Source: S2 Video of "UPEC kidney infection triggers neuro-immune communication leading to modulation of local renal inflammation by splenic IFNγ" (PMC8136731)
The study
The authors infect rat kidney tubules, and cultured human kidney epithelial cells, with uropathogenic Escherichia coli (UPEC) to study the first hours of the host response. One question is what the bacterial toxin α-hemolysin (HlyA) does.

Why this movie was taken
It follows the morphology of infected host cells, to set beside measurements made on the medium flowing out of the channel. A498 human renal epithelial cells grow in a microfluidic channel under continuous flow (75 µl/min) and are infected with UPEC strain CFT073, which makes HlyA and carries no GFP. A companion movie (S1 Video) shows infection with an isogenic mutant lacking HlyA. This is a single bright-field panel with no fluorescent marker. The arrow gives flow direction (left to right). The printed clock is hh:mm of infection, counted from when bacteria were introduced, and runs from 04:00 to 05:00; 2 frames per min, 121 frames. Scale bar 100 µm. One representative experiment of 3.

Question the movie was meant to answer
Does the shape or attachment of the epithelial cells change during this hour of infection, and if so how?

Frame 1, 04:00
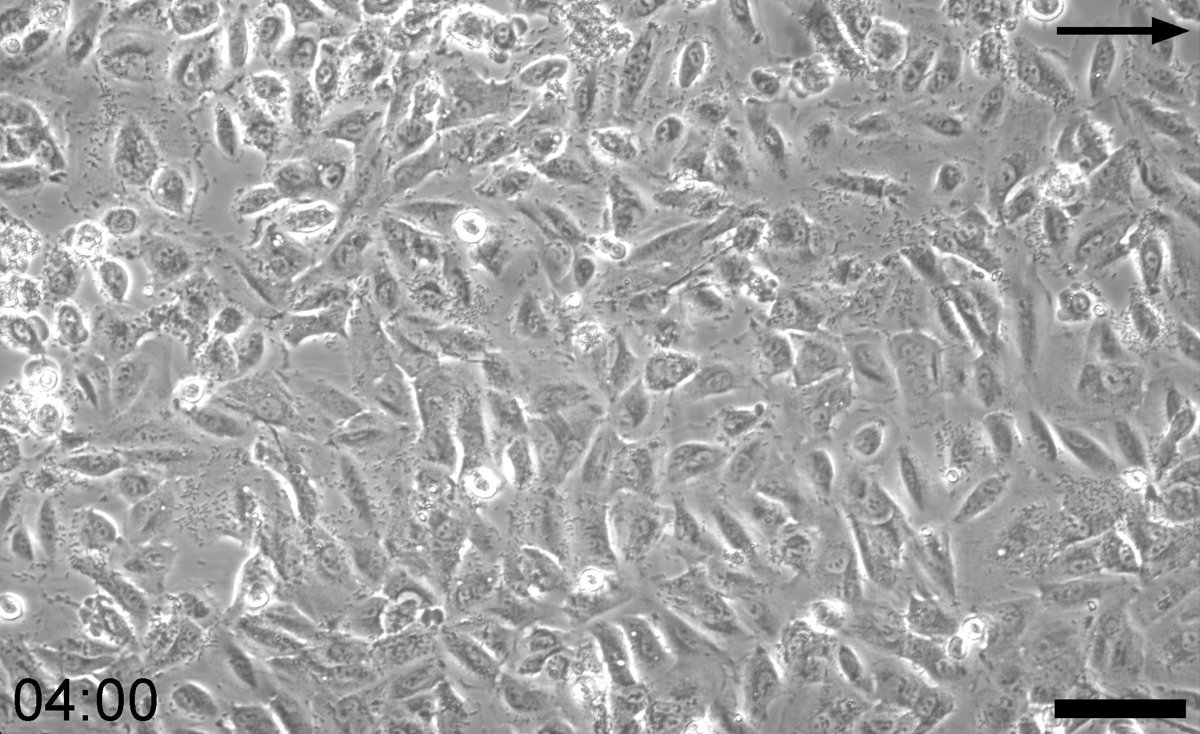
A498 cells, a human renal epithelial line, form a nearly continuous sheet on the channel floor, standing in for the lining of a kidney tubule. Such cells hold themselves flat through integrin-based adhesions to the substrate, junctions with neighbours and a tensioned actin cytoskeleton. Flow, like urine in a tubule, carries off loose bacteria and dilutes what they secrete, so UPEC must adhere to persist, typically through fimbriae. CFT073 also secretes HlyA, known from other work to insert into host membranes, let calcium in and, at high dose, lyse cells; at lower doses it can disturb signalling and adhesion. The experiment asks whether the epithelium keeps its shape and grip under this attack.

Four hours in, colonisation is well established: short dark rods lie singly and in dense patches over and between the cells, so bacteria are holding on against the flow and probably multiplying there. Most host cells still look attached, spread polygons or spindles with discernible nuclei. A minority are rounded and phase-bright, some crusted with granular material; a few, mostly upstream, already bear smooth, rounded blebs, and a few bare gaps open between neighbours. These could be early toxin injury, but mitosis, ordinary cell death or incomplete confluence could give rounded cells and gaps in one frame.

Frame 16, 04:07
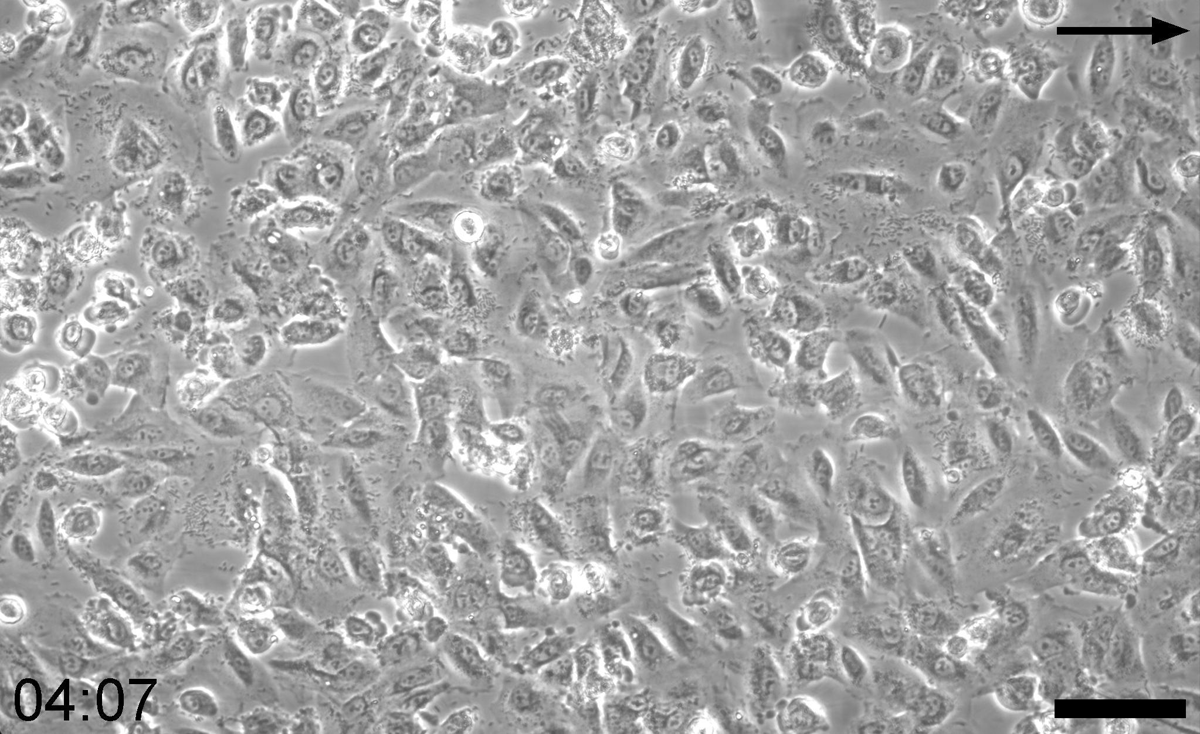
Attached epithelial cells are now losing their spread shape, one by one or in small groups, and the sheet is opening up. Near the upstream, lower edge, one cell draws in its margins within the first minutes and ends as a compact disc with a bright halo. Farther up, a pair of flat neighbours pulls away from the adjoining sheet late in the interval, leaving a bare crescent, and cells bordering an older gap retract and enlarge it. Contracting cells, a few of them well downstream, also push out smooth, dark blebs, where membrane probably lifts off a pressurised cortex. Many cells elsewhere stay spread.

Retraction within minutes suggests that actomyosin tension is overcoming weakened adhesions and junctions. HlyA-driven calcium entry could do both, but this movie alone cannot assign the cause. Clustered rounding with blebs and widening gaps, and no clear divisions, makes mitosis an unlikely main explanation. Most rounded cells stay in place against the flow with discernible nuclei, so they keep some anchorage and show no obvious wholesale lysis. Bacteria remain on the cells, and look more crowded on shrunken ones, probably gathered in as the surface contracts.

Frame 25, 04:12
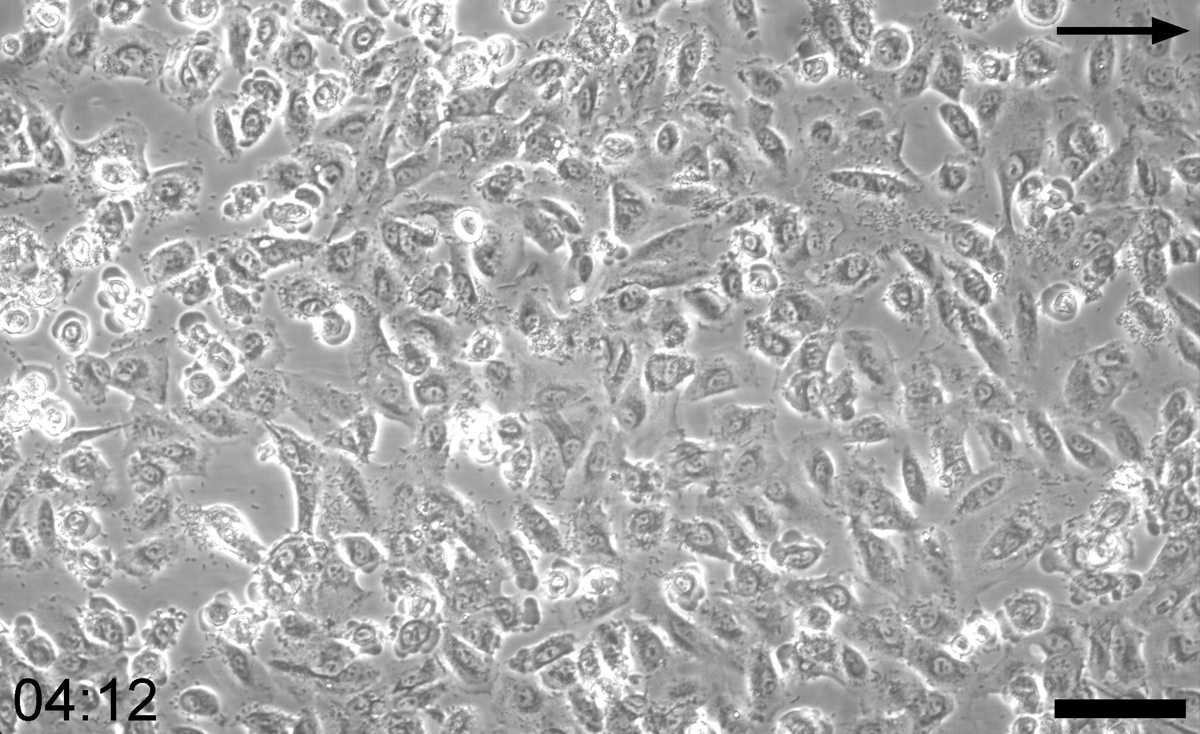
The epithelium is now failing in abrupt steps, with individual cells giving up their spread shape within a minute or so. Near the upstream, lower part of the sheet, a slit opens at about 04:10 beside a thin-edged cell and widens. Then, between about 04:11 and 04:12, the broad flat neighbour collapses into a compact body, leaving a large bare area. Just before, near the upstream, upper edge, a very broad cell with a thick triangular centre pulls in most of its thin skirt within half a minute; its centre turns bright and rounded, while a faint flap stays on the floor. Such sudden release suggests that adhesions give way under stored actomyosin tension, perhaps passing load to neighbours, some of which are now drawn into sharp points.

The patch of bacteria condenses with the collapsing cell, supporting the idea that they are bound to its surface. Blebs have become common on rounded cells. Contraction or HlyA-induced calcium entry and swelling could each cause this. The rounded cells largely stay anchored despite flow, though one bright, already round cell at the upstream edge is gone by 04:11, probably carried off. Much of the downstream sheet remains spread.

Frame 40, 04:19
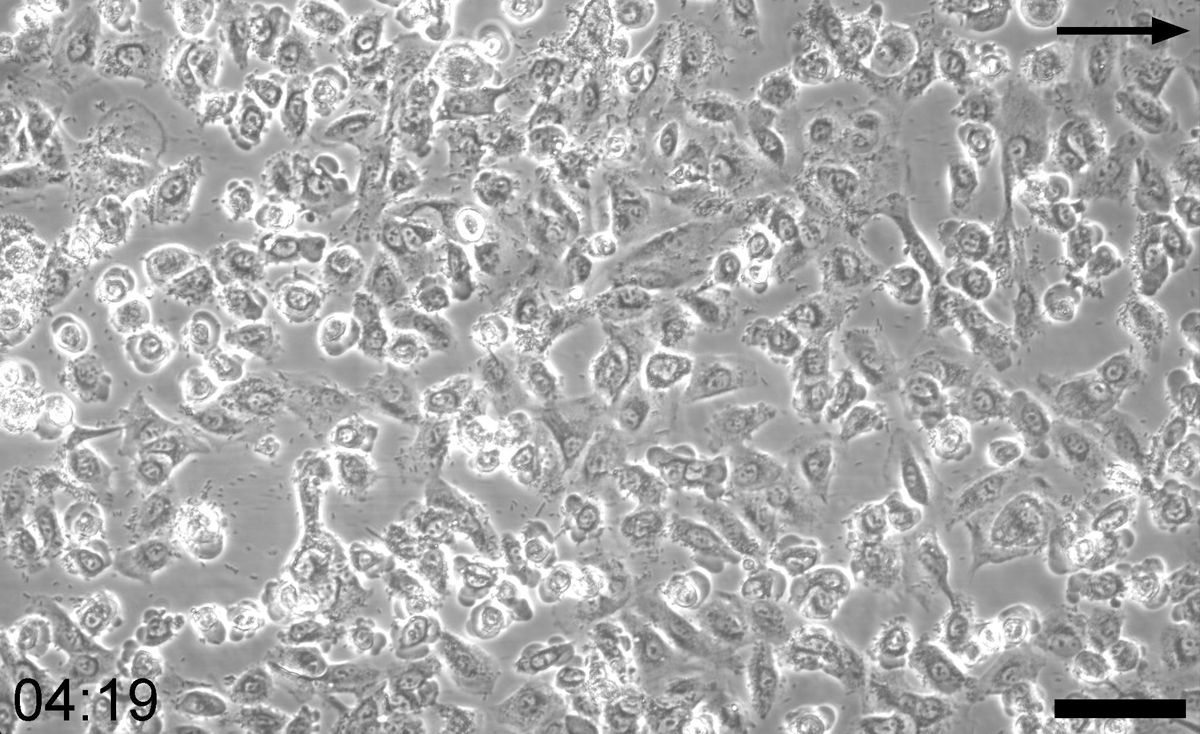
Rounding has become the common fate of the epithelium and now reaches well downstream, where flat cells contract, gaps merge and some neighbours stay joined only by stretched strands. Near the upstream, lower gap, a bacteria-covered cell stays moored to a cluster until about 04:16, then by 04:17 is a ball near its other end. It recoils upstream, against the flow, so its own tension, not drag, probably broke the weaker attachment. It then stays put, still gripping the floor.

One cell does the reverse. The broad cell near the upstream, upper edge that pulled in its skirt at about 04:11 is spreading again: its bright centre flattens, and a thin lamella, its margin lined with bacteria, advances about 12 µm over bared floor by 04:19. Regrowth needs actin assembly and new adhesion, so this cell is alive and contraction is not always terminal; perhaps the calcium signal or membrane injury was brief.

Blebs on many other cells grow, shrink and change shape from minute to minute. This suggests a working contractile cortex more than simple passive swelling, though HlyA pores could drive both. Most rounded cells remain with visible nuclei. Individual rods also sit on the newly bared floor, so bacteria are not confined to host surfaces.

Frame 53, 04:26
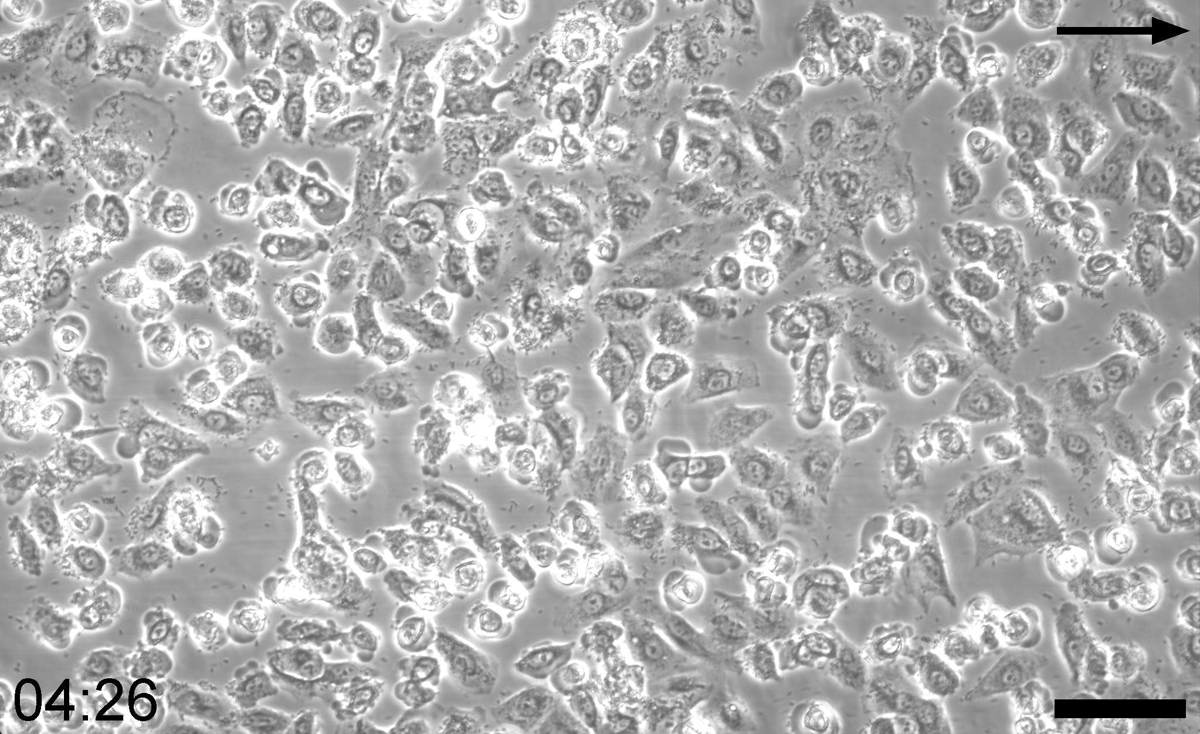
The epithelium keeps breaking up into separate cells, mostly because the last stretched connections fail. Along the upper rim of the large upstream gap, a flat strip of cells holds until about 04:21, and by 04:23 has parted into contracted bodies with bare floor between them. Downstream, near the upper edge, a drawn-out cell bridging two groups lets go by about 04:21, and a long, narrow neighbour pulls in its process between 04:25 and 04:26. Long stability then quick recoil again fits tension held until an attachment gives way.

Upstream, already rounded cells stay roughly in place but keep blebbing. The bacteria-laden ball repeatedly changes outline without leaving, and many cells still show nuclei. Ongoing reshaping suggests that living cortex is still contracting; it does not rule out leaky membranes. Near the upstream, upper edge, the re-spreading cell keeps pushing its lamella outward at 1–2 µm per minute and shows two nuclei as it flattens, even as the cell beside it rounds up at about 04:23. The broad strand beside the large gap and several flat cells downstream hold on. Neighbours therefore differ in resistance and in recovery, perhaps through toxin dose, membrane repair or adhesion strength.

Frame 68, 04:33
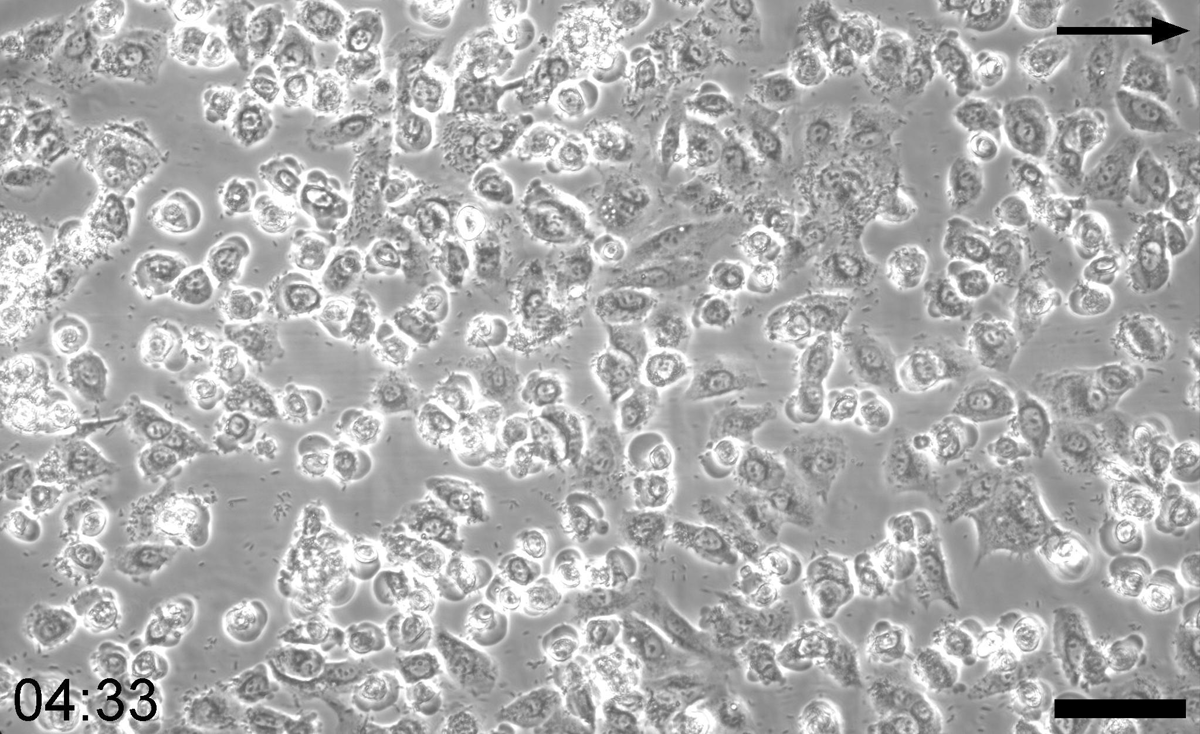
Thinly spread cells keep giving way abruptly, including one that had recovered, even as cells that have already rounded hold their ground. Near the upstream, upper edge, the re-spread, two-nucleus cell stops advancing at about 04:27, then from about 04:31 its lamella becomes pointed and by 04:33 is pulled back some 30 µm, crowding bacteria around a more compact body. This is its second contraction, so the cell has cycled between contraction and spreading rather than simply resisting.

Beside the large lower gap, a flat cell rounds between about 04:28 and 04:30. The strand below it stays tethered to two rounded cells until about 04:31, thins and lets go by 04:32, then shortens into the cluster at its base by 04:33. The freed pair stays put despite flow, so this connection fails before the final anchorage. This still fits contractile tension overcoming weakened adhesions.

In mid-sheet, a small flat cell pushes out large blebs from about 04:28, then has withdrawn them by 04:33 and lies flat again. In other blebbing cells, cortical actin reassembles under the bleb membrane and pulls it in (PMC4632591), so blebbing here can be a reversible bout. Many nuclei remain visible, with no obvious mass lysis. Several triangular cells with prominent nucleoli and some downstream cells remain spread, so susceptibility is still uneven.

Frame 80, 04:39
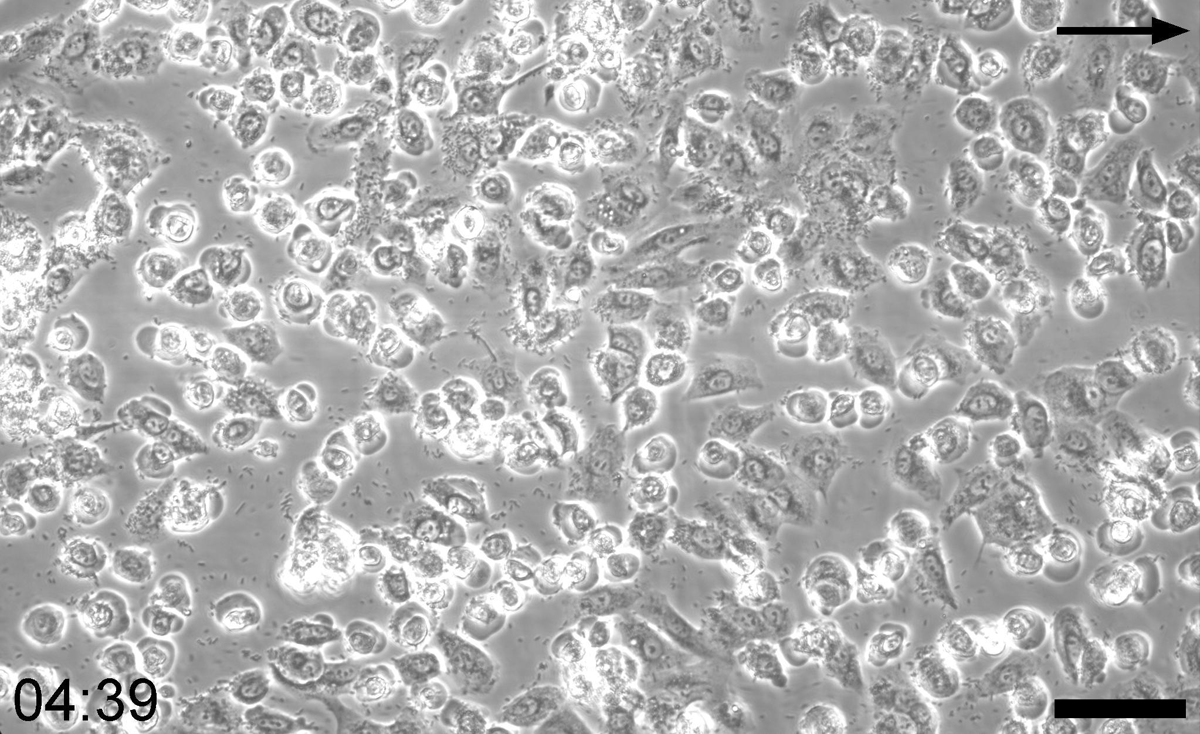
Cells that have already rounded are now being drawn together by their remaining connections, so losing spread shape does not end their mechanical activity. Upstream of the central cluster, a blebbed cell sits against a thin thread rooted at a flat cell until about 04:36. By 04:38 it has slid roughly 45–50 µm, more than one cell width, mostly across the flow and slightly upstream, to join rounded neighbours. Drag would have carried it downstream, so contraction through another tether probably pulls it. The thread stays behind, tipped with bacteria; it may be a retraction fibre, though a filamentous bacterium is possible. The freed pair beside the large gap swings with a third cell as a linked chain, and by 04:39 its end touches the crowded clump at the lower cluster, so the chain is held by a flexible mooring rather than a broad grip on the floor.

Contraction also continues elsewhere: a column of cells linking two groups in mid-sheet parts by about 04:36, and a broad upper-middle cell becomes compact and blebbed by about 04:38. Nuclei persist in many cells, and some triangular and flat cells still resist, with no mass detachment.

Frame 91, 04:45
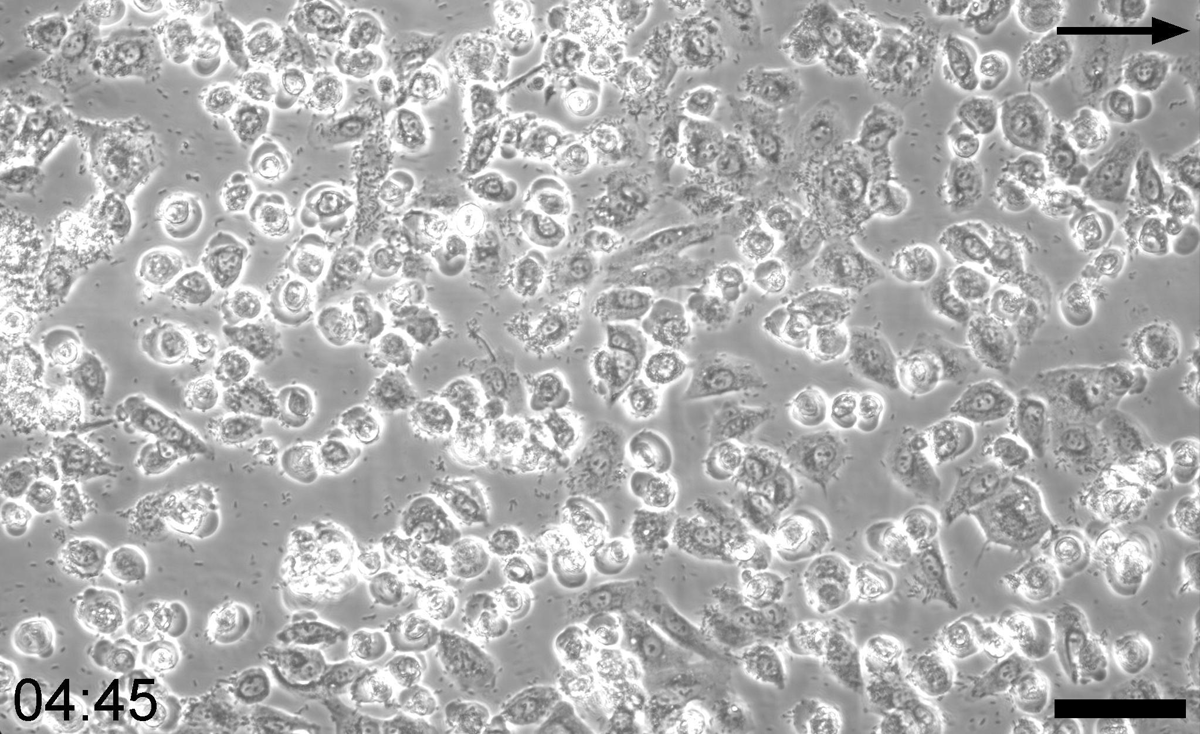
The remaining links between rounded cells are now failing too, so the epithelium is passing from contracted groups toward single cells on weak moorings. The swinging three-cell chain lets go of the crowded clump at the end of the lower cluster by about 04:40 and its freed end pulls back, leaving bare floor between them. It does not stream away, so its other end probably still holds.

Farther downstream, a large rounded cell appears on bare floor beside a small rounded group by 04:41, then by 04:45 lies about 45 µm, roughly its own width, upstream. I cannot trace its origin; it may have arrived loose in the flow, but moving back upstream suggests a tether or contact with neighbours.

Late spreaders are still contracting: a bacteria-lined cell in the upper mid-sheet draws in to a narrow body at about 04:43, and a cell in the broad downstream patch near the upper edge becomes compact. Recovery also recurs. The small mid-sheet cell that blebbed earlier starts a second bout at about 04:40, with blebs that merge and travel round its edge, and by 04:45 is smooth and flat again. Such bouts fit intermittent rises in contractility, perhaps with calcium, better than steady swelling, but no calcium is measured here. Many nuclei persist, and several triangular and spindle cells remain spread, so weakening is still uneven.

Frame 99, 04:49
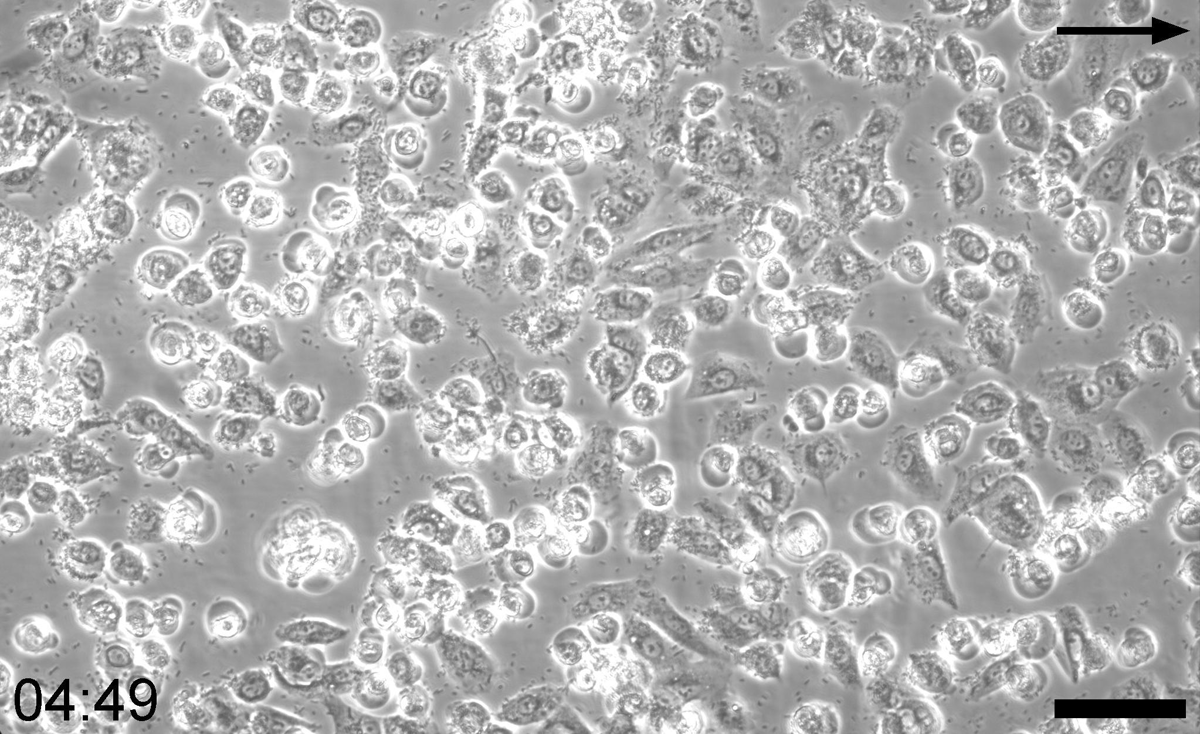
The epithelium is now breaking into balls of cells as well as single cells, because cohesion inside a group can outlast its links to neighbours. The bright, crowded clump at the upstream end of the lower cluster reshapes while still joined until about 04:47, separates by 04:48 and is an isolated, blebbed ball at 04:49. It stays near its starting point despite flow, so some basal attachment probably persists. Its rounding after release fits cells pulling on one another, though cortical blebbing and swelling may add to its shape.

The swinging three-cell chain bends, re-forms and bunches up without washing away, supporting a flexible tether. Near the downstream edge, rounded cells shift upstream and by 04:47 join others into a bridge across bare floor, reaching a large polygonal cell. Their movement against the flow again points to mutual pulling. The polygonal cell itself stays spread, narrowing only slowly around a thin corner process, probably a retraction fibre, that was already present. In the broad patch nearer the upper edge, a bacteria-edged cell also narrows gradually. Some triangular and spindle cells remain spread, and nuclei persist in many cells, so this is still uneven loss of attachment rather than obvious mass lysis.

